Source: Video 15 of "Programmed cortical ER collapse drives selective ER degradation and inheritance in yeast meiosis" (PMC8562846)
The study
The authors film living diploid budding yeast (Saccharomyces cerevisiae, SK1 strain) going through meiosis and spore formation in sporulation medium, and ask how the endoplasmic reticulum (ER) is organised and passed on to spores, and which proteins matter.

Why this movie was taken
It tests a quadruple deletion mutant, rtn1Δ rtn2Δ yop1Δ lnp1Δ. Rtn1, Rtn2 and Yop1 curve ER membrane into tubules; Lnp1 helps maintain three-way tubule junctions. Other movies show wild type, the triple mutant and lnp1Δ alone. Green is GFP-HDEL, marking the ER lumen; magenta is Htb1-mCherry, a histone marking chromatin. Single panel, wide-field epifluorescence, one frame every 10 min at 30°C. The printed clock runs from 00:00 to 16:00 (hr:min), though the caption says 15 h 10 min. Scale bar 2 µm. Neighbouring cells may be partly in view.

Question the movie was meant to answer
In cells lacking all four proteins, how is the ER distributed, and does its distribution change, relative to the chromatin as time passes?

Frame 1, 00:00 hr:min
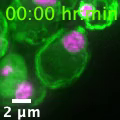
This diploid yeast cell has yet to divide its nucleus: Htb1-mCherry marks one rounded, mottled chromatin mass about 2 µm across, set near one side of the cell. That fits a premeiotic or prophase I state, though chromatin alone cannot separate the two.

The ER is one continuous membrane system made of the nuclear envelope and the cortical ER, which tethering proteins hold against the plasma membrane. In wild-type cells the cortical ER mixes tubules and sheets, with reticulons and Yop1 curving the membrane and Lnp1 helping maintain junctions. Meiosis then makes four nuclei from one, and prospore membranes enclose each with a share of the cytoplasm, so the ER must be partitioned too. The experiment asks whether the ER can still reorganise relative to chromatin without these four shaping proteins.

At present GFP-HDEL lies mostly at the cortex, as a long, nearly unbroken rim, with a brighter patch between the nucleus and the nearby cell edge. The continuous rim suggests sheet-like cortical ER, as expected for this mutant, although wide-field blur could merge fine tubules. The perinuclear ER is faint, and the dim interior is probably cytoplasm and vacuole. One neighbour with diffuse GFP and compact chromatin may be dying, so I will follow the central cell.

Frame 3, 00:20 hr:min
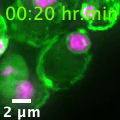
The cell is still undivided, but its chromatin looks more compact within an intact nucleus. The Htb1-mCherry mass was notched at 00:10, and by 00:20 it is denser and slightly smaller. GFP-HDEL now outlines a nearly complete nuclear envelope, with a narrow gap between it and the chromatin. Meiotic chromosome condensation could explain this, as could a rotated nucleus or a better-focused midplane. Yeast keeps its nuclear envelope through meiosis, so an intact envelope does not date the stage.

The cortical ER has become less even. Between 00:10 and 00:20 a bright patch appears along the plasma membrane, far from the nucleus, while the neighbouring rim thins and breaks up. The cell is probably gathering cortical ER into a thicker sheet or stack, so membrane can still redistribute locally without the four shapers. A focus shift could exaggerate this, and most ER remains cortical, so there is no general retreat from the plasma membrane. The older patch beside the nucleus persists.

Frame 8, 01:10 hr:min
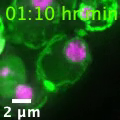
The cell is still in an undivided state, most likely premeiotic or prophase I. Htb1-mCherry remains one mass that changes outline and regains its mottled texture, so the compaction at 00:20 was transient and not evidence of lasting condensation. Between 01:00 and 01:10 the nucleus shifts about 1 µm inward, its GFP-HDEL-marked envelope still surrounding the chromatin. In meiotic prophase, actin-driven forces on telomeres move chromosomes and deform nuclei; that could contribute here, though rotation or focus could too.

The ER patch beside the nucleus stays near the cell edge as the nucleus moves away, so it is probably cortical rather than a bulge of the envelope. The far patch persists for the whole interval at nearly constant size, about 1.5 µm long and 0.9 µm wide, so ER can stay gathered locally at the cortex for the best part of an hour. Elsewhere most ER stays peripheral, but by 01:10 the rim looks doubled in places and one strand bows inward beside the far patch. This may be local detachment, or sheet edges at another depth; there is no wholesale move toward chromatin.

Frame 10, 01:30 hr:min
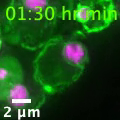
The cell still has one undivided nucleus, and its ER keeps remodelling at the cortex without gathering around the chromatin. The Htb1-mCherry mass narrows into an oval at 01:20, then becomes heart-shaped with a notch inside a clear GFP-HDEL envelope. The notch may be the histone-poor nucleolus turning into view. These quick shape changes fit chromosome movement in prophase I, though nuclear rotation could produce them too.

The far ER patch shrinks over both steps, from about 1.5 to 1.0 µm long, ending nearly an hour of roughly constant size. Its membrane may be spreading back into the neighbouring cortical ER, although part of it could be leaving focus. The rim persists as thin, locally doubled strands, while the strand that bowed inward is no longer distinct, so it did not begin a lasting detachment. By 01:30 a strand appears to join the nuclear envelope to the cortex, a link also expected in normal yeast.

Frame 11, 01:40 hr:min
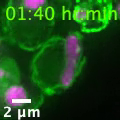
The cell has almost certainly entered anaphase I: its chromatin has gone from one rounded mass to a single bar about 5 µm long and 1 µm wide, crossing the cell along one side. The spindle, unlabelled here, is probably lengthening and pulling homologous chromosomes toward opposite poles. Htb1-mCherry is still continuous between the ends, so separation is incomplete; its dimmer signal is expected from the same histone spread over a larger area. Faint GFP-HDEL flanks the bar, consistent with yeast's closed division, in which the nuclear envelope stretches around the chromosomes.

The cortical ER has not followed the chromatin. The rim away from the nucleus persists, as does the far patch, now somewhat more diffuse. ER also caps one end of the bar, probably because the nucleus has extended into the cortical patch there. This makes my premeiotic reading at 01:10 unlikely: the cell was probably in late prophase or already approaching metaphase I.

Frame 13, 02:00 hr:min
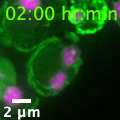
The cell has completed chromosome segregation in meiosis I. By 01:50 the bar has resolved into two compact Htb1-mCherry masses near opposite ends of the cell, about 4.3 µm apart; by 02:00 they are only about 3 µm apart. The anaphase I spindle has probably disassembled, releasing the outward push and letting the nuclear regions relax inward, although rotation could shorten the apparent distance. Whether one nuclear envelope still joins them is unclear; in other work on yeast it can remain continuous into meiosis II.

The ER cap stays at the cell pole as the chromatin withdraws, leaving a clear gap. This supports my reading that it is cortical ER, independent of nuclear position. The far patch shrinks to a small spot and then is no longer distinct, while the nearby cortex shows doubled strands, one reaching toward the closer nucleus. Membrane may have spread into them, or focus may have changed. Most ER remains peripheral, so segregating homologs did not trigger general detachment from the plasma membrane.

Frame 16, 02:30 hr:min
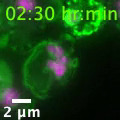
The cell is probably between its two divisions, assembling meiosis II spindles rather than yet pulling sister chromatids apart. The two Htb1-mCherry masses from meiosis I lengthen until they nearly meet end to end at 02:10; by 02:20 they form a lobed figure with a thin tail toward one pole, and at 02:30 about four lobes lie crowded together. The chromatin as a whole draws in, from about 4.4 to 3.5 µm between 02:10 and 02:30, the opposite of the stretching expected in anaphase II. The lobes may be parts of two nuclei in prophase or metaphase II seen overlapping. GFP-HDEL strands run between the lobes, probably the envelopes of these neighbouring nuclei, or folds in an envelope they still share.

The cortical ER still persists as a long rim away from the chromatin. Beside the chromatin, however, it becomes patchy, leaving a small ring-like ER loop at the cell edge, while the rim now ends in an inward curl at one pole. This may be the start of local detachment, but neighbours also blur at 02:30, so a focus shift could contribute. Most cortical ER has not collapsed onto the nuclei.

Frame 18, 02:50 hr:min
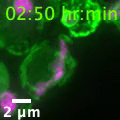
The cell now appears to be in anaphase II, with spindles (unlabelled) stretching sister chromatids apart. By 02:40 the crowded lobes have become a narrow, segmented Htb1-mCherry line about 5 µm long; by 02:50 one end has advanced toward the opposite cell pole, bringing the chromatin to about 6 µm end to end with a thin bridge to the middle mass. A hazier mass beside the line may belong to the second spindle at another depth. The interval since anaphase I, about an hour, is similar to that in the study's wild-type and triple-mutant cells, so the divisions themselves are not obviously slowed.

The cortical ER is still mostly in place. At 02:40 its rim away from the chromatin is sharp and continuous; by 02:50 it is thicker and doubled, with a faded stretch near one pole, and the small ER loop has become a diffuse patch. In other work, cortical ER leaves the cell edge and moves near the nuclear envelope at the transition between meiosis I and II (PMC6711709), and in the study's wild-type cell much ER has left the cortex for the middle of the cell by this stage. Here there could be early local detachment or defocus, but not wholesale collapse.

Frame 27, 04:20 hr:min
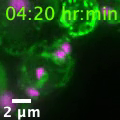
The cell has completed meiosis II: by 03:10 four separate Htb1-mCherry masses sit in two pairs near opposite cell ends. At 03:00 two parallel masses already lay at one pole, as expected if two spindles were working side by side. The four then compact quickly to roughly 0.8 µm, as expected of nuclei being packaged into spores. One pair, 2.1 µm apart at 03:40, draws to 0.85 µm by 04:20; one nucleus may be swinging beneath or toward its partner, since its sharpness also changes. Prospore membranes are unlabelled, so their closure cannot be judged.

The ER now reorganises in two steps. The rim persists at 03:00 and 03:10, but by 03:20 it is broken on its longest side and the cortex becomes patchy, while a bright ER mass lies beside one pair. Then, between 04:10 and 04:20, GFP-HDEL above the cytosol shifts from about half cortical to mostly internal: a thick body appears against one nucleus and a patch with a bright strand beside the pair at the other end, leaving thin cortical strands. Focus sharpened this step, but it suggests real gathering. It comes over an hour after anaphase II, whereas in the study's wild-type and triple-mutant cells a central ER mass is present within about 20 min. Collapse here looks late and partial rather than absent; ER capture by spores is unproven.

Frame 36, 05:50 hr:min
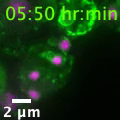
The cell is now in the spore-forming phase, with its four meiotic nuclei settling into separate positions. The Htb1-mCherry masses round up, and the two that nearly touched at one end move from about 0.9 to 1.8 µm apart. Prospore enclosure and growth could push them apart, but they were already about 2 µm apart at 03:40, so this may equally be one nucleus swinging back out from beside its partner.

The ER is shared unevenly among these nuclei. The inner nucleus of the separating pair keeps a GFP-HDEL-rich body throughout, with a loop-like lobe from about 05:10 to 05:50. The thick body beside the inner nucleus of the other pair shrinks to a cup by 04:50; the cup looks fainter at 05:20, is visible again at 05:30–05:40 and is weak at 05:50, so its ER is dwindling or spreading, with focus adding flicker.

Thin cortical strands are clear on both sides at 04:50 and still present at 05:40, but the cortex now holds only about a fifth of the GFP-HDEL above the cytosol; most lies inside. At 05:50 the rim is reduced to a short arc and scattered puncta. This could be fragmentation of leftover ER, but a neighbour's ER also changes appearance, suggesting a focus shift.

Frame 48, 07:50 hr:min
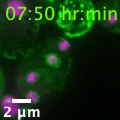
The four nuclei have settled into nearly fixed positions, and the cell is now arranging spore ER around them. The GFP-HDEL body beside the inner nucleus of the separating pair draws in by 06:30, flanks the chromatin by 06:50 and forms a nearly complete ring about 1.5 µm across by 07:50. The ER has probably rounded up against the nuclear envelope inside a forming spore, although rotation could turn a side lobe into a ring. Htb1-mCherry dims there, from chromatin relaxation or a change of focus. The outermost nucleus at each end has a thin partial rim. From the fourth nucleus, the inner one of the other pair, a faint ER arc extends by 06:50 and by 07:50 curves away from it into the cell. In the study's wild-type cell, spores at this stage have ER both close to the nucleus and as a curved line nearer the spore's edge, so this arc may be spore-peripheral ER; the vacuole's edge is the alternative. Amounts remain uneven.

Outside the nuclei, bright puncta persist until about 07:00, then fade into diffuse signal; a faint cortical arc remains. In other work, lysis of the mother cell's vacuole late in sporulation degrades material left outside spores (PMC6711709), but the vacuole is unlabelled here and focus can produce such fading. Perinuclear ER can therefore form without the four shapers, but its enclosure in spores remains unproven.

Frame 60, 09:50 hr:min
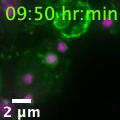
The four spores, if they are closing as I suspect, are now maturing with little further movement: the nuclei stay compact and hold their spacing for two hours, and ER sharing among them remains uneven. The inner nucleus of the separating pair keeps by far the most close GFP-HDEL. Its ER looks like a ring at 08:10 and 09:10, but a tight halo with a few neighbouring puncta at 08:30 and 09:50. The neighbour's ER alternates in step, so this is mostly focus rather than repeated remodelling. The outermost nucleus beyond it keeps a faint partial rim. The inner nucleus of the other pair has little ER against it; the faint arc that leaves it is still visible at 08:10, then hard to follow.

ER outside the nuclei also persists, as scattered puncta and short cortical remnants at 08:30 and again at 09:50, so its earlier fading was not clearance and vacuolar lysis has no support yet. These remnants are probably ER left out of the spores, but without a prospore-membrane marker some could lie inside.

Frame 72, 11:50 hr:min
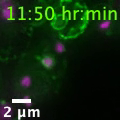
The cell has reached a quiet stage, probably late spore maturation. Its four nuclei stay compact and nearly fixed for two more hours, apart from the separating pair moving slightly further apart (about 1.7 to 1.9 µm), which could be slow spore growth or a small tilt.

Unequal ER distribution persists. The inner nucleus of that pair still holds most of the close GFP-HDEL. Its ER looks loop-like at 10:30, then returns to a tight halo, thicker on one side and with a small attached body; the neighbour's ER changes with focus too, so I would not call this remodelling. At the inner nucleus of the other pair, the faint arc seen earlier is now clearer as a round contour about 2.5 µm across, at 10:30 and again at 11:30, with the nucleus at its edge. Spore ER in the study's wild-type cell makes contours of nearly the same size with the nucleus placed the same way, so this is probably the spore's own peripheral ER, although the vacuole's edge is not excluded. This spore may therefore hold ER away from its nucleus rather than lack it.

Scattered ER puncta remain outside the nuclei, so this ER has not been cleared. The neighbour's GFP has dimmed by about half since the start yet still forms a strong cortical rim, so bleaching alone does not explain the central cell's sparse cortical ER.

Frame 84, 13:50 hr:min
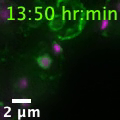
The cell remains in what is probably late spore maturation, with no new phase of nuclear movement: the separating pair keeps its spacing at about 1.9 µm, so the slight widening I noted at 11:50 has not continued.

The unequal perinuclear ER is now long-lasting. The inner nucleus of that pair still holds the most close GFP-HDEL, and by 13:50 its halo is somewhat broader, with the small attached body no longer distinct from it. That body may have merged into the perinuclear ER, though a tilt could superimpose the two. The outermost nucleus beyond it keeps a thin ER cap at its edges from 12:10 onward, so it has some ER, just much less.

Htb1-mCherry dims in the other pair while staying bright in the outermost nucleus, which suggests tilt or focus more than chromatin loss. The round ER contour there is visible at 12:10 and then fades as its nucleus dims, so its disappearance most likely means this side has left focus rather than that the boundary has gone. A few ER puncta still lie between the two pairs, so there is still no sign of their wholesale destruction.

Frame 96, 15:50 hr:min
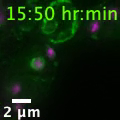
The four nuclei appear to have reached a stable late-spore state. The separating pair remains about 1.7–1.9 µm apart, and the shared displacement with neighbouring cells is field drift, not migration.

Unequal perinuclear ER persists: GFP-HDEL still surrounds the inner nucleus of that pair, forming a ring about 1.5 µm across at 15:50. The outermost nucleus beyond it has only a thin cap, and the inner nucleus of the other pair has little ER against it. There, Htb1-mCherry brightens and dims repeatedly, supporting focus over chromatin loss. The round contour about 2.5 µm across returns at 14:10, 14:50, 15:00, 15:10 and 15:40, the same frames in which this nucleus is bright, so it is a lasting structure coming in and out of focus. Its size and the nucleus at its edge match spore ER in the study's wild-type cell, so it is probably spore-peripheral ER, with the vacuole's edge as the alternative.

Sparse ER remnants also remain outside the nuclei. Across this movie, ER therefore left much of the cortex and came to lie around one nucleus, and probably at the edge of another spore, without the four shapers, but late and unevenly. One cell cannot show whether their loss caused that imbalance, and spore enclosure remains unproven.

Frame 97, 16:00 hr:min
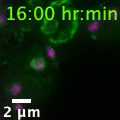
The cell does not visibly change in this last interval, consistent with a settled late-spore state. All four Htb1-mCherry masses hold their positions, with the separating pair still about 1.8 µm apart, and GFP-HDEL still rings the inner nucleus of that pair, thickest on the side away from its partner. The outermost nucleus keeps only its thin ER edge. The inner nucleus of the other pair still has little ER against it, and its round contour is barely visible in this focal plane, so the imbalance in close ER lasts to the end.

The sparse ER remnants outside the nuclei look fainter: the spot near the separating pair and the short strands between the pairs almost blend into the background. That could be clearance of leftover ER, but one frame of fading matches the earlier focus-related flicker, and a neighbour's ER and chromatin also change appearance, so I would not read it as ER breakdown.

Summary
The yeast ER joins the nuclear envelope to a cortical network tethered to the plasma membrane, and must be repartitioned as meiosis makes four nuclei from one. At 00:00 this quadruple mutant had one Htb1-mCherry nucleus and a long, nearly continuous cortical rim of GFP-HDEL. A local cortical patch appeared at 00:20 and dispersed by about 02:00. Chromatin stretched in anaphase I at 01:40, separated by 01:50, and stretched again in anaphase II at 02:40–03:00, leaving four nuclei by 03:10. The cortical rim largely persisted through both divisions and broke up from 03:20. Between 04:10 and 04:20 most remaining ER signal came to lie inside the cell, in bodies beside nuclei; thin cortical strands lasted to about 05:40, and short remnants and puncta later. By 07:50 one nucleus had a nearly complete ER ring, which lasted to 16:00. A second had little ER against it, but a faint arc from 06:50 became a round contour about 2.5 µm across, probably spore-peripheral ER. Spores probably formed, but without a prospore-membrane marker their closure is unproven.

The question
The movie answers this largely. The ER starts mainly cortical (over 80% of GFP-HDEL above the cytosol at 00:00) and is still about half cortical well after the chromatin has divided (03:10–04:10). It then changes: the cortical share drops to about a fifth at 04:20 and stays there, although sharper focus exaggerated the step. So ER can leave the cortex and gather without all four proteins. In the study's wild-type and triple-mutant movies a central ER mass is already present within about 20 min of anaphase II; here it took over an hour, and cortical strands stayed. The move therefore looks delayed and incomplete rather than blocked. Part of the perinuclear signal is nuclear envelope, and wide-field blur, focus shifts and bleaching (a neighbour lost about half its signal by 11:50) limit the late frames. One cell of each genotype cannot show which features the deletions cause.

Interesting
1. One nucleus kept most perinuclear ER from 07:50 to 16:00, while another seems to hold its ER as a contour with the nucleus at its edge, the arrangement and size seen in wild-type spores. Spores may therefore differ in where their ER lies as well as how much they have. The imbalance in close ER is fairly certain in this view; that the contour is spore ER rather than the vacuole is probable. Z-stacks with prospore-membrane and vacuolar markers, scored across many tetrads and against wild type, would test it.

2. ER leaves the cortex about an hour later, relative to anaphase II, than in the wild-type and triple-mutant cells, although the gap between the two divisions is similar. ER release may be uncoupled from nuclear division when Lnp1 and the tubule shapers are all missing. I am moderately sure of the delay in this cell and unsure of the cause. Timing cortical loss from anaphase II in many cells of each genotype, including lnp1Δ alone, would test it.

3. The two chromatin masses drew closer after anaphase I, from about 4.4 to 2.8 µm between 01:50 and 02:00. The wild-type and triple-mutant cells do the same over about 30 min, so tilt alone is unlikely, and the move does not depend on these mutations. Spindle disassembly may let a still-connected nuclear envelope recoil. Three-dimensional imaging of tubulin and a nuclear-envelope marker every minute could decide.

